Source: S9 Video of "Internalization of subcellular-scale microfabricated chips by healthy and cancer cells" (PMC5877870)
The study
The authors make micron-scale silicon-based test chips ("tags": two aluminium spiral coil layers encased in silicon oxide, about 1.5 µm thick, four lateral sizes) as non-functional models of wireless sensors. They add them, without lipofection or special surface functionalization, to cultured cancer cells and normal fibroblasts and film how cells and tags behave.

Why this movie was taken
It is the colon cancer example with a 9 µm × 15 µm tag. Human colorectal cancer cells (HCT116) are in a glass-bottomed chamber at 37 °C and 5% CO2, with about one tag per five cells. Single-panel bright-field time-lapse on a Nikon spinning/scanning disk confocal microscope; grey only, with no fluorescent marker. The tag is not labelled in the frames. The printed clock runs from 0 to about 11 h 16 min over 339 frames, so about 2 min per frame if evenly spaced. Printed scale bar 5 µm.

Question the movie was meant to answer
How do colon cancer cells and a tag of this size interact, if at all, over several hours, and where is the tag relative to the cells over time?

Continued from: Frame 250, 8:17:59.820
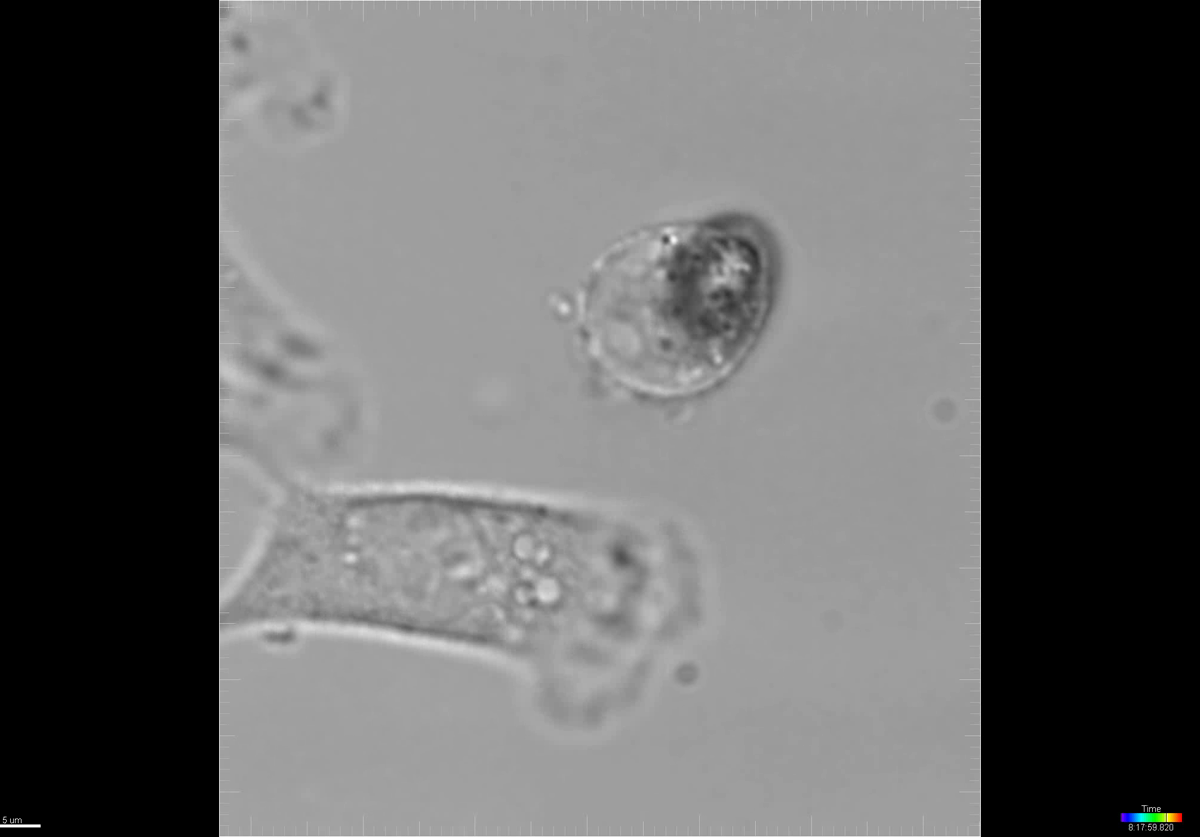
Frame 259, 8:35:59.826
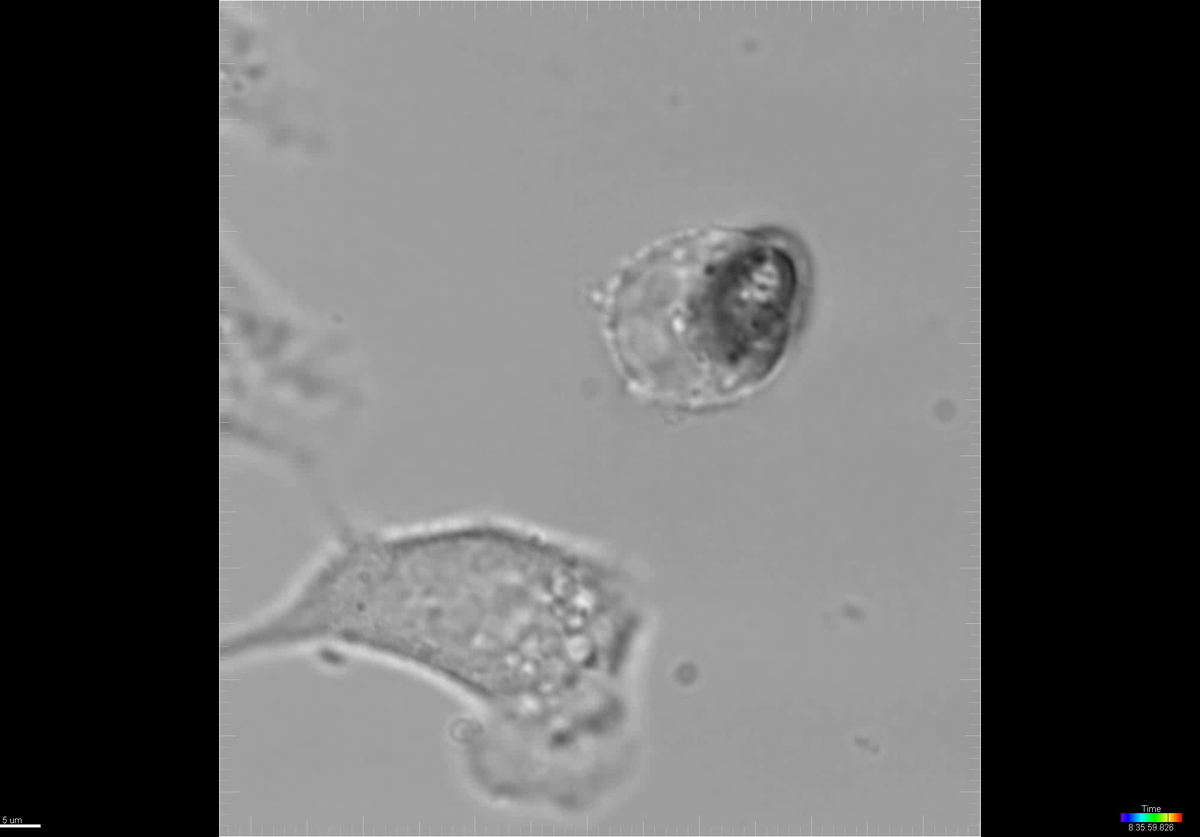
The HCT116 cell holds the tag inside its rounded outline and carries it as a unit. From about 8:28 the cell body shifts some 2 µm toward the tag's side and the tag moves with it by about 3 µm, so the inward progress of the last interval has paused but is barely reversed. By 8:36 the tag shows a sharp dark edge with a thin grey layer, roughly 1.5 µm thick, outside it. That layering fits a sheet of membrane and cytoplasm over the tag better than the soft crescent did, though defocused tag could still contribute and sealed uptake remains unproven. Granules and vesicles shift around the tag's end, perhaps endosomes moving in the cytoplasm beside it.

The neighbouring cell turns away: its forward ruffle withdraws while a broad side lamella extends about 7 µm, and its rear thins into a tail. Actin assembly has probably shifted to the new front. The two cells remain apart.

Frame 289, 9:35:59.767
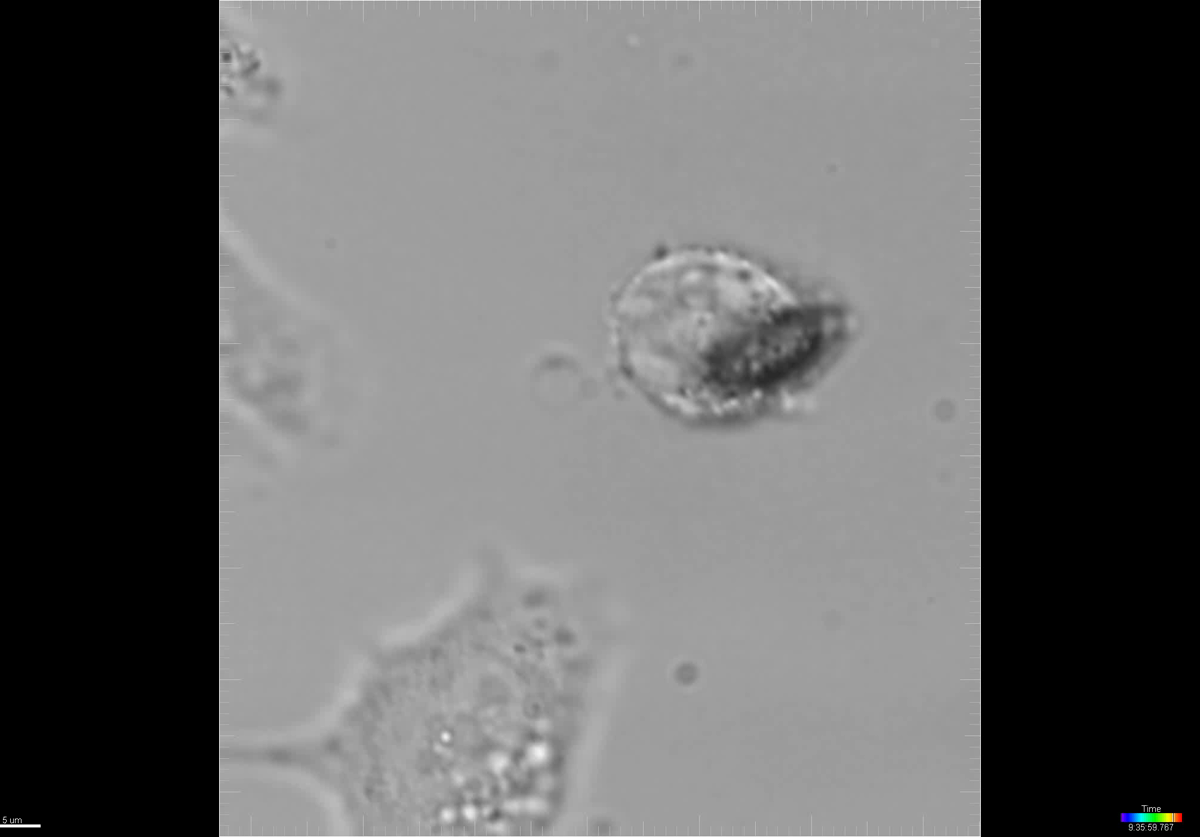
The HCT116 cell turns the tag so that one end points outward, and its outline is drawn into a beak around that end. Until about 9:16 the tag lies steeply along the margin beneath the thin outer layer while the body hardly moves. Over the next 20 min it swings roughly 35–40°, mostly by 9:26, when the cell margin begins to taper around its outer end. The beak stays smoothly covered until about 9:34; by 9:36 the end projects about 4–5 µm beyond the rounded body, with the tag again long and narrow.

Tenting of membrane and cortex over a rigid object would produce this shape and favours wrapping; cortical contraction or actin flow probably supplies the torque. However, the body's margin now meets the tag at a notch, and no clear layer covers the tip, so partial uptake with an exposed end fits too. The cell is also partly out of focus, so neither reading is firm. The inward progress seen earlier is partly reversed.

Still no furrow appears. The neighbouring cell flattens and follows its new front, its vesicle-rich region moving about 15 µm away from the tag-bearing cell.

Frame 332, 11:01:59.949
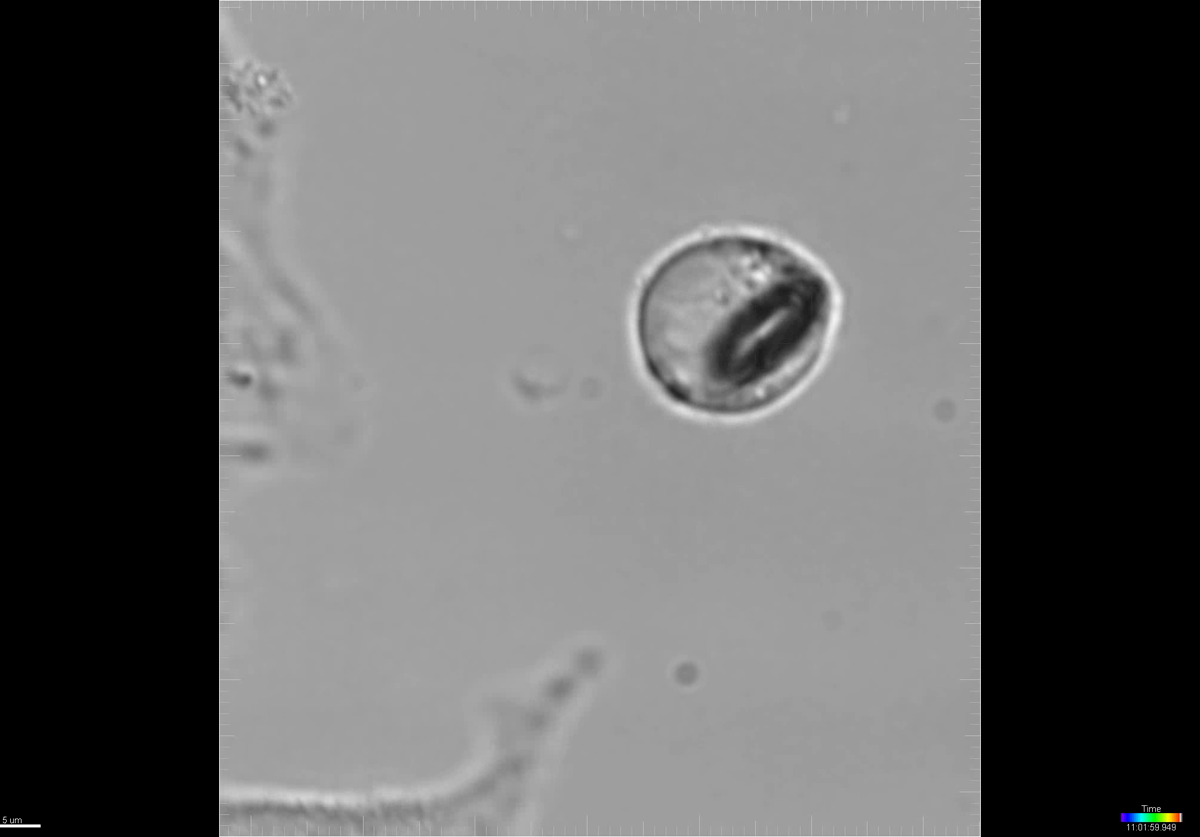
The HCT116 cell pulls the projecting tag back in and now almost certainly holds it inside. The beak shrinks by 9:50. At 10:04 irregular lobes, probably blebs or folded membrane, bulge around the tag's side, and by 10:06–10:10 the margin closes into a nearly circular outline around the tag, whose outer end abuts the cortex while cytoplasm borders the rest. The cell comes into focus at the same moment, so part of this abrupt closing may be a change of viewing plane. But margin and tag, with its coil lines visible, are then sharp together and stay so for nearly an hour, which makes a tag merely above or below the cell unlikely. Actin-driven wrapping and cortical contraction probably finished the uptake; membrane sealing itself cannot be resolved. The protrusion at 9:36 was therefore a temporary setback.

From about 10:44 the tag turns roughly 20° inside the cell and presses its outer end against the cortex, raising a slight corner. Vesicles crowd beside it. The margin roughens again at about 10:18, then smooths by 10:34 as blebbing subsides, fitting a taut cortex. The outline has widened by a micrometre or two since 9:54, so swelling or stress is possible, though focus contributes; viability cannot be judged here. The lower neighbour crawls away, trailing a tapered process.

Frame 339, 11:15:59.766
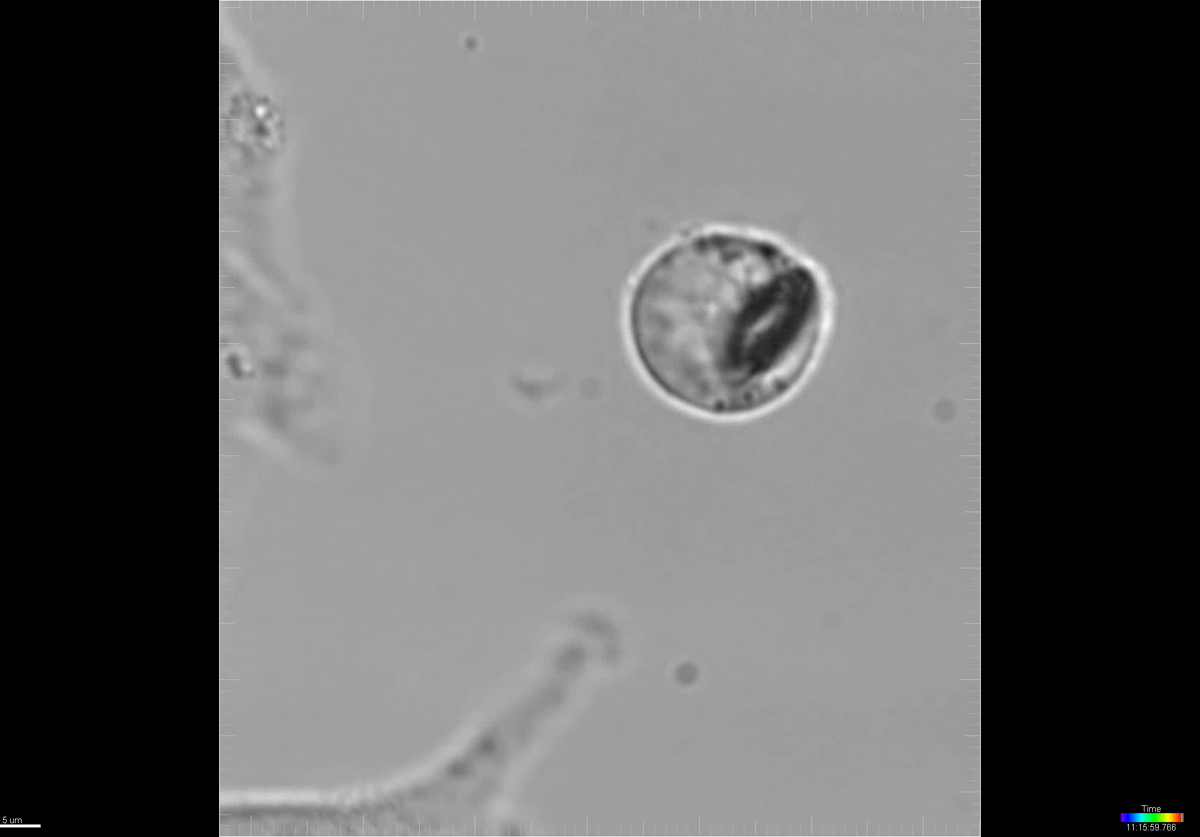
The HCT116 cell keeps the tag inside its rounded outline to the end of the film, which supports stable uptake rather than brief overlap. The tag turns about 10–15° further while its outer end stays against the cortex; its inner end swings toward the margin, the slight corner flattens a little, and its apparent length shortens by about 2 µm, so it is probably tipping out of plane as well. Dark granules at the rim shift by about 40° toward the tag's inner end, mostly by 11:08. This matches the tag's direction but covers a larger angle, so cortical flow or cytoplasmic rearrangement fits better than the whole cell turning rigidly. The smooth region, probably nucleus, becomes mottled, perhaps from altered focus, cytoplasm moving across it or nuclear change.

The margin stays intact without renewed blebbing, but persistent rounding leaves viability and stress unresolved, and bright field cannot show whether membrane has sealed around the tag.

The lower neighbour's process lengthens by about 3 µm and forms a blunt, curled tip, so it is not simply a passive trailing tail.

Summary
An HCT116 cell meets a passive tag, adheres to it, carries it and apparently engulfs it. The cell crawls by actin-driven protrusion and rear release, reaching the tag about 25 min in. Until about 2:30 contact is weak: the tag tilts, slips free at about 1:16 and turns while the cell passes. At 2:30–2:32 it jumps 5–6 µm to the flank, then tips onto its edge and follows the cell, even through a reversal by 3:38. Adhesions linked to the contractile cortex probably provide this traction.

By 5:14 the cell has retracted its processes and rounded, and it stays rounded to the end. From about 7:10 the tag moves into the cell's outline, partly emerges by 9:36, and from about 10:06 lies within a closed, nearly circular margin. Slow membrane spreading and cortical contraction probably drive this uptake. The tag turns inside but remains there at 11:16, while neighbours keep migrating without touching.

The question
The movie answers most of the question, but not all of it. The cell and tag clearly interact: the tag is separate at 0:00, beside the flank at 1:48, attached and transported by 3:38, partly wrapped or overlapping around 8:04, and apparently internal from about 10:06 to 11:16. Transport sideways and through a reversal argues strongly against simple pushing or drift. The late frames show margin and tag sharp in one plane with cytoplasm around all but the tag's outer end, which abuts the cortex, making internalization very likely. Focus shifts as the margin closes, so the exact moment is uncertain. One bright-field view cannot prove that membrane has sealed, identify the uptake route or establish viability. It follows one cell; the tag is unlabelled, but its measured face of about 15 × 9 µm and its visible coil lines fit.

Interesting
1. The cell rounds before clear wrapping and stays rounded for about six hours without a furrow, while neighbours remain spread. Rounding could aid uptake or reflect stress, mitotic arrest or early injury; in oncosis, cells swell and bleb (PMC3513597), and this cell blebs and widens slightly late on. Rounding is not an inevitable cost: in the study's melanoma movie a cell that takes up a tag of this size spreads and migrates afterwards, and in its other colon cancer movie many tag-free cells are round. The timing is clear; the cause is not. Film tag-free and tag-bearing cells with DNA, adhesion and viability markers, and follow them after uptake.

2. Uptake takes hours and partly reverses at 9:36, suggesting that cortical forces compete with wrapping of a rigid object. I am moderately confident, since tilting and focus also change the outline. Test with a membrane dye, an outside-only tag label and 3D imaging, with Arp2/3 or myosin inhibition.

3. The tag jumps forward at 2:30–2:32, much faster than the cell front, then tips onto its edge. An unseen tether or filopodium may have reeled it in before adhesion spread. Traction is likely; the structure is a guess. Test with fast F-actin imaging, integrin blocking and protein-free or passivated tags.

